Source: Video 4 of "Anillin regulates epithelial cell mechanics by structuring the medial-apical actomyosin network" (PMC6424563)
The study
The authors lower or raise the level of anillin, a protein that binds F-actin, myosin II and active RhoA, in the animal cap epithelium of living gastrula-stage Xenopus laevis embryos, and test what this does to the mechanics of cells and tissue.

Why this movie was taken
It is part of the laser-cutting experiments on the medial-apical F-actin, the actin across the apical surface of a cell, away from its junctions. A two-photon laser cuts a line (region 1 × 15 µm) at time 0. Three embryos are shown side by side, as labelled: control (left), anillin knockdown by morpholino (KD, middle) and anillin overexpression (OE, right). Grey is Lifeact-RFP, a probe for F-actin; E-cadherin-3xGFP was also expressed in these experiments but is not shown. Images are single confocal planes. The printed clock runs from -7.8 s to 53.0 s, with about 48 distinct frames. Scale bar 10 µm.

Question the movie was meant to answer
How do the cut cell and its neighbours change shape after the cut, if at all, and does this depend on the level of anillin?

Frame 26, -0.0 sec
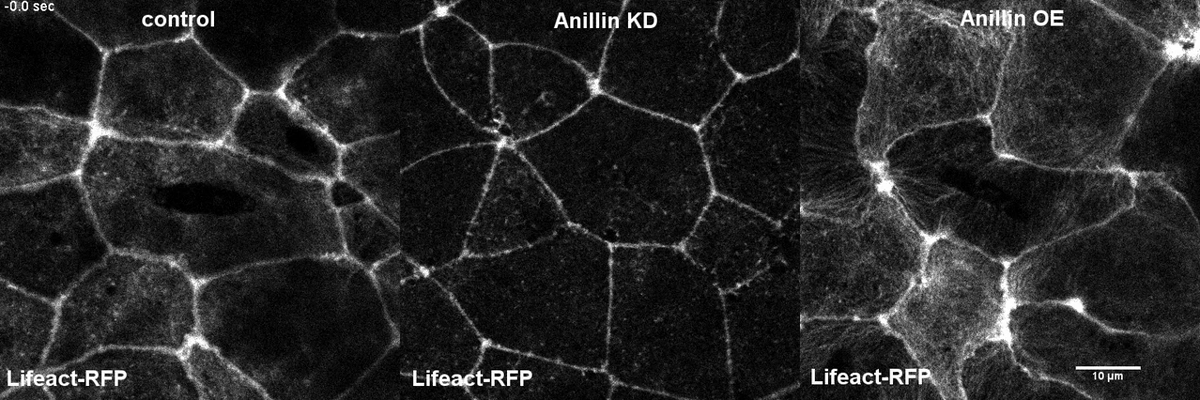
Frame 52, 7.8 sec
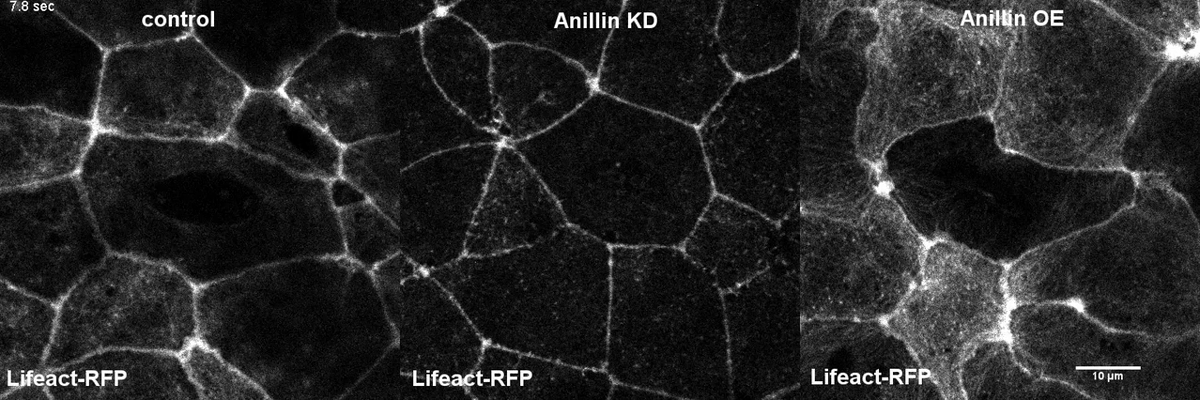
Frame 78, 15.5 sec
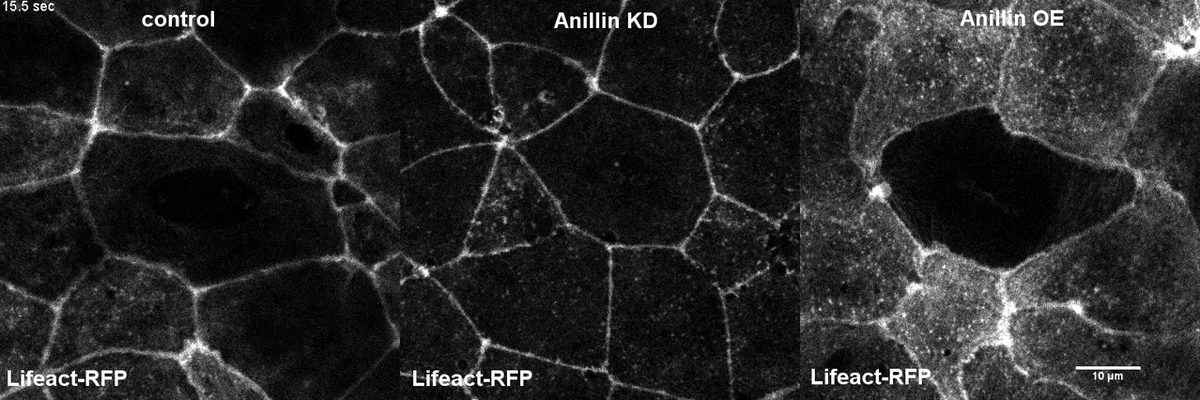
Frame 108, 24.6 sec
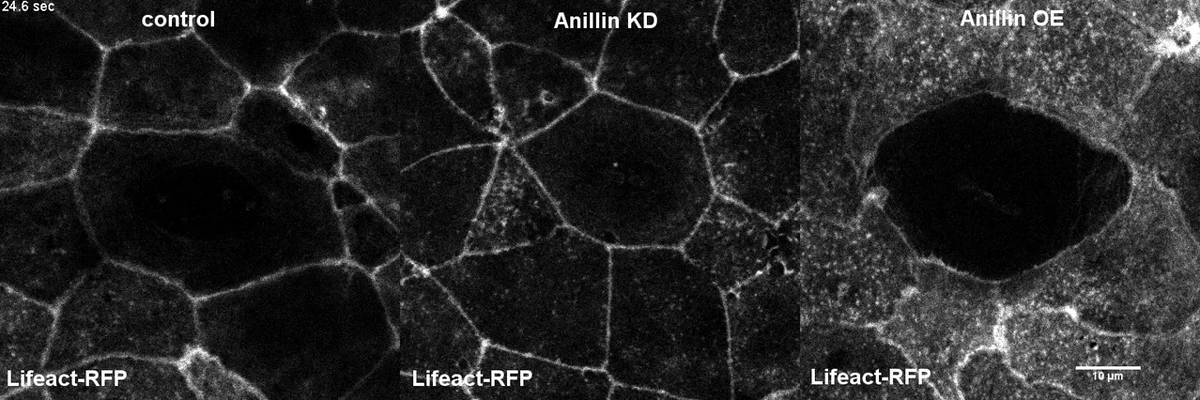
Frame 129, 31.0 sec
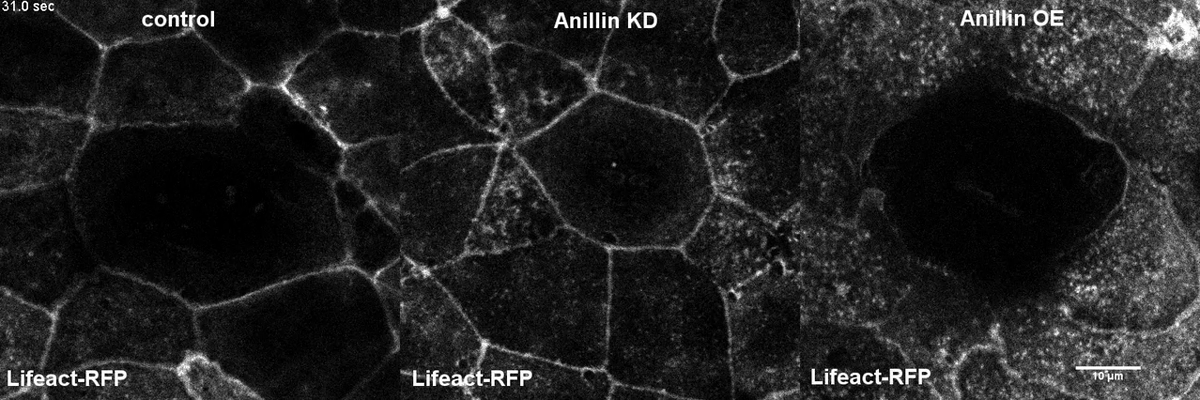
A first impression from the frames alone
Uncut OE neighbours swap long medial filaments for bright puncta within about 15 s. Frames: before the cut these apices carry fine filaments and vertex fans. From about 8-10 s puncta appear, the filaments become indistinct, and total medial Lifeact rises up to about 2.5-fold in most neighbours, including parts of the sheet not touching the cut cell. Known: calcium and apical F-actin waves follow wounding in Xenopus gastrula epithelium. Inference: a wound signal may do more than add F-actin. It may reorganise an anillin-bundled array into foci (contractile nodes, new branched actin or microvilli). Focus must be excluded, because a shallower plane could show microvilli instead of the filament layer, but the change begins while most junctions are still sharp.

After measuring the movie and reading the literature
Wound fills uncut neighbours with actin dots
In one frog embryo with extra anillin, cutting one skin cell was followed within about 10-20 seconds by bright actin dots in five of nine patches measured on uncut cells, while fine actin cables faded in several patches, but cables were not shown to turn into dots.

Not testable here: the reading needs z-stacks, a sham exposure and calcium, Rho or myosin reporters. The one focus test that could be run supports it only to about 12-13 s after the cut.

Before the cut, the anillin-overexpressing cells carry fine apical filaments and vertex fans. After one cell is cut, medial Lifeact rises in 6 of 6 boxes on uncut cells, to about 1.3-2.1 times baseline at 16-24 s. Round dots increase clearly in 5 of 9 uncut boxes, for example from 9-12 to about 40 in one. They have at least doubled by 12 s in 4 of 9, but do not rise in 5 control and knockdown boxes or 2 cut-cell boxes. A cruder count did find a rise in one control box. This part is real and mostly precedes the loss of focus.

Filament fading is weaker. Power along the original direction is halved in 5 of 6 boxes by 19 s, one of which rebounds to 0.80, but in only 3 of 6 by 12 s, one a strong array. Two of these three were already down to 0.8 before the cut, and a weak control box falls equally. The strong fan beside the left vertex is the best case: 0.42 at 12 s, while the cut cell's fan across the same vertex keeps 0.63. But the cut cell's right-hand filaments are themselves at 0.12 by 17 s, and junctions broaden from 16 s, so later losses may be focus. Loss and dots coincide in only 2 of 6 boxes, both with weak filaments. Conversion of cables into dots is therefore untested.

Adding ATP without a cut (Video 6) also produces dots: at least doubled in 6 of 7 boxes of the overexpressing panel, but in 2 of 3 controls too. Filament order dips and recovers in 3 of 6 overexpressing boxes and dips in 2 of 3 controls. It supports fast punctate assembly, not dependence on anillin. A second overexpressing embryo in Fig. 3F looks speckled at 18.1 s with sharp junctions, by eye.

The paper measures opening and strain after these cuts and reports the ATP burst, whose printed overexpression panel shows dots not described in the text. The nearest known result is the calcium and apical F-actin wave after wounding in Xenopus gastrulae (PMC10918254). What remains new is its punctate form in anillin-overexpressing cells and a possible fading of their filaments. Calcium or ATP as the cause, and what the dots are, is inference.

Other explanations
(a) Shallower focal plane showing microvilli. For: single plane, dots outlast junctions, some dots pre-exist, junctions broaden from about 16 s, cut-cell filaments lost by 17 s. Against: sharp junctions to 13 s with dots already doubled in 4 of 9 boxes, rising signal. As main cause of dots before 13 s about 0.2; of filament loss at 15-20 s about 0.5; after 25 s about 0.8.
(b) New round actin, or Lifeact drawn to it, masks an intact array. For: filaments and dots coexist at 6.7 s; strong arrays and dots occupy mostly different boxes. Against: oriented power falls absolutely. About 0.3.
(c) Compression by the opening cell. For: outward shift of about 1 µm. Against: too small for 1.3-2.1x, and ATP acts without a cut. About 0.1 as main cause.
(d) Imaging light or bleaching. For: oriented power in fan and far left already at 0.8 before the cut; a control box falls likewise. Against: brightness rises; Video 3 arrays persist. About 0.1 for weak boxes.

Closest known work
Nearest: PMC10918254 (passages opened): wounding Xenopus gastrulae raises calcium and apical F-actin in neighbours as a wave, apical rise about 30 s, 12-27 µm/s. Same tissue, trigger and time scale. Left as new: only the punctate form of the rise in anillin-overexpressing cells, and a possible fading of their filament arrays.
PMC6424563 (source): ATP burst in OE cells; dots visible, not described.
PMC12516192 (passages): ATP through P2Y2 drives F-actin assembly and contraction in Xenopus ectoderm; no filament-to-dot result in passages read.
PMC5140269 (passages): calcium-mediated actin reset after laser or ATP in mammalian cells; cortical actin disassembles, stress fibres are much less affected.
PMC9076686 (passages): calcium bursts weaken Swip-1 crosslinking in fly wounds; other crosslinker.
PMC11942550 (opened, abstract part returned): calcium bursts fuse and extend apical actin in Xenopus multiciliated cells.

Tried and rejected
Withdrawn from the first version: junction width 'unchanged to 20 s' (it broadens from 16 s); the cut cell as a focus control to 18 s (good to about 12 s only); the swap as a general statement (2 of 6 boxes); Video 6 as OE-specific support. Ridge/blob ratio and plain coherency were ambiguous: coherency rises in top-right and bottom boxes. The relative-threshold dot count was replaced by a fixed-threshold roundness count, whose threshold is set by filaments and so is insensitive in strong arrays. Oriented power also falls in control C_top (0.33 at 12 s) and slowly in C_botL (0.93 at 12 s, 0.60 at 19 s); KD_bot stays at 0.9-1.3. In Video 6 the fixed boxes are shifted by flow and up to 42% saturated; OE right, bottom-left and bottom-middle lose less than 20% of filament order at the burst, and OE top shows no clear dot rise.

